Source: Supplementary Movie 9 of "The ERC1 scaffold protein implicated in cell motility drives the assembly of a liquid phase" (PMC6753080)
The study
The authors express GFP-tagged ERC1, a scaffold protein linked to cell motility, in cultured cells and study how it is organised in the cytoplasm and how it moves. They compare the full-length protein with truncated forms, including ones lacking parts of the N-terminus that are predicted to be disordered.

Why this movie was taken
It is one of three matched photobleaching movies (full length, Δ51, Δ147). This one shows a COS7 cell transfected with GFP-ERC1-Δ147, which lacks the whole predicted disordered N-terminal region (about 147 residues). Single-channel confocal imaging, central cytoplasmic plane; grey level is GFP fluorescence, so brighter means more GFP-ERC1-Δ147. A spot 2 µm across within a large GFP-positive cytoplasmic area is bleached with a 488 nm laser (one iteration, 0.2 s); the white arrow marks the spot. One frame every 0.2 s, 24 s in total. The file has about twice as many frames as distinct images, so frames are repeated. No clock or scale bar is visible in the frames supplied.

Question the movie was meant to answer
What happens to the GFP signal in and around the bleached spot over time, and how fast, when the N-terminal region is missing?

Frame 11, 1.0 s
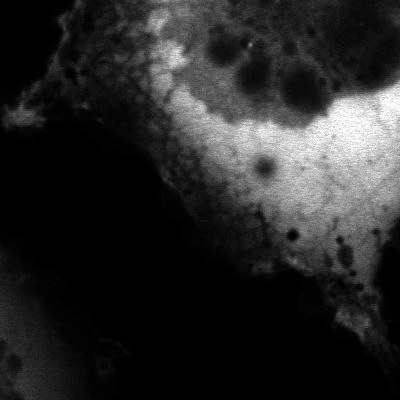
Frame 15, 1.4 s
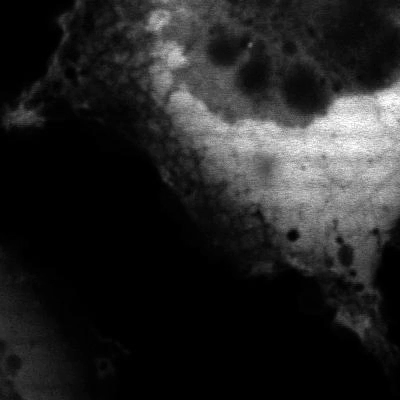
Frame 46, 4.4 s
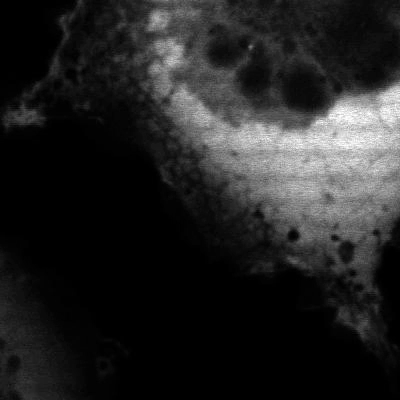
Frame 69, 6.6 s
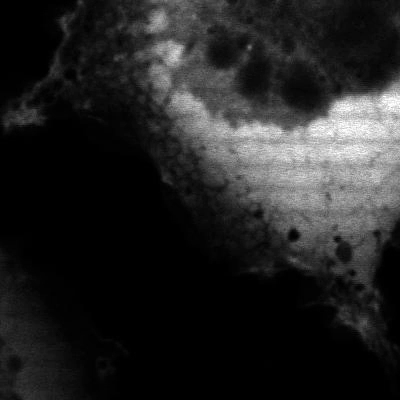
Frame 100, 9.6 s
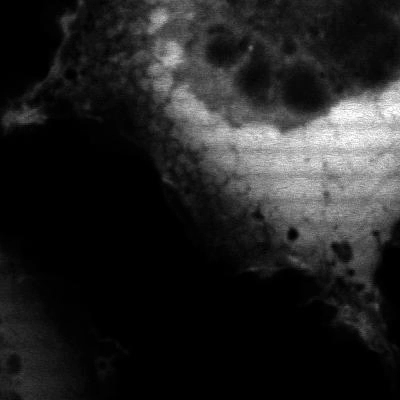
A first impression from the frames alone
A fast-exchanging, N-terminally truncated pool keeps an abrupt concentration step beside dimmer cytoplasm. Frames: the bleached spot refills within seconds, yet the brightness step at this border stays sharp to 24 s. On the opposite flank the same pool fades gradually into a mesh of small compartments. Knowledge: molecules that move microns in seconds should blur an unsupported step in soluble protein, so something must maintain it. Inference: either ERC1-Δ147 still forms a dense phase through its coiled coils, or a membrane or organelle barrier, or a steep change in accessible volume, sets the level. The first would mean the disordered region is not needed for retention at this expression level. The second would mean that fast recovery and a sharp edge do not show a condensate here. The bleach lay inside the domain and did not test this.

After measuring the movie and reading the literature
Sharp edge of a mobile ERC1 condensate persists
In one cell, a bright pool of shortened ERC1 protein refills a bleached hole within seconds yet keeps a sharp edge against dimmer cytoplasm, as expected of the large liquid-like condensate that the source paper already says this pool is.

What is untested comes first. No file contains a bleach across this border, an inert co-expressed protein, a membrane marker or a z-stack for delta147, so what holds the step in this cell cannot be settled here. Everything below about Movie 9 is one cell.

The observation stands. The bleached spot falls to 0.29 of its surroundings, recovers half the loss in about 0.8 s and nearly all by 3-4 s. Meanwhile the inner border does not soften: 29 of 36 positions are narrower than 10 px at the start and 33 of 37 at the end, and none exceeds 20 px at either time. The contrast stays 2.5-2.8-fold after the bleach. From the recovery I estimate that an unsupported step would blur by about 40 px in 24 s; when the real image is blurred by that amount, 18 of 18 positions exceed 20 px, so the measurement could have failed. The outer flank is gradual, 12-16 px. Some results are less tidy: a fifth of positions are 10 px or wider at the start, one or two exceed 20 px at middle times, and a longer fitting window gives 5-7 px.

The reader left open a dense phase, a barrier or an accessible-volume change. The paper commits to the first: it calls these areas large condensates, says delta51 and delta147 both form them, and finds the disordered N-terminus neither necessary nor sufficient. This very cell appears in Fig. 3e and Supplementary Fig. 5. Full-length droplets in Movie 6 keep a 7-8-fold step over the recording. GAPDH shows no correlation with full-length condensates and Nile red does not follow them, which argues against volume or membrane explanations, though neither was done with delta147.

Other evidence pulls the other way. Blobs in this cell change shape without steady rounding, so they do not show liquidity. The step is weaker than in full-length droplets. Ordinary FRAP cannot separate phase separation from clustered binding (PMC9758202). PMC10267580 reports ELKS1 without its disordered region as mostly diffuse, so dispensability is disputed. I therefore put the condensate reading at about 75%.

Verdict: a real feature of one cell, whose leading explanation is already the paper's stated conclusion. What I add is an edge-width measurement, not a new finding.

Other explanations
1. Accessible volume, cell thickness or overlap with nuclear lobes. For: dim zone surrounds dark bodies, single plane, modest ratio, GFP-ERC1 never compared with an inert protein here. Against: 29-33 of 36-37 edge positions are <10 px wide; GAPDH does not follow full-length condensates (Pearson ~0 rather than negative, so not strongly excluded either), but this was not done with delta147. ~14%.
2. Membrane or organelle barrier. Against: mean border profile is monotonic with no line, and Nile red does not follow bright full-length ERC1 areas in COS7 (Supp. Fig. 1d). A thin unlabelled membrane would be invisible, and it was not tested for delta147. ~5%.
3. Binding to clustered fixed sites without phase separation: classical FRAP cannot exclude it (PMC9758202). ~5%.
4. Artefact (saturation, repeated frames, stripes, display): checked; ~1%.

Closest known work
Nearest, opened: PMC6753080 (the source). Same: names these areas large delta147 condensates with fast recovery. Left as new: only the edge-width measurement, in one cell, which adds no new conclusion.
Opened at passages: PMC10267580, ELKS1 lacking the N-terminal disordered region is predominantly diffuse with few weak puncta, opposite to the source; construct, expression or cell type may differ (inference). PMC9758202, classical FRAP cannot tell phase separation from clustered binding; half-bleaching can.
Title and opening only: PMC8580480, PMC10693550, PMC10337942.

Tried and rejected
Fading of the two zones as a flux test: an untouched neighbouring cell fades equally. Blob rounding as proof of liquidity: aspect ratios fluctuate in both blobs and show no steady rounding; dropped as support. Ratio comparison with Movies 7 and 8: their inner edges face nucleus or dark bodies. Membrane-like line in the mean border profile: none, but below resolution it could not be seen.

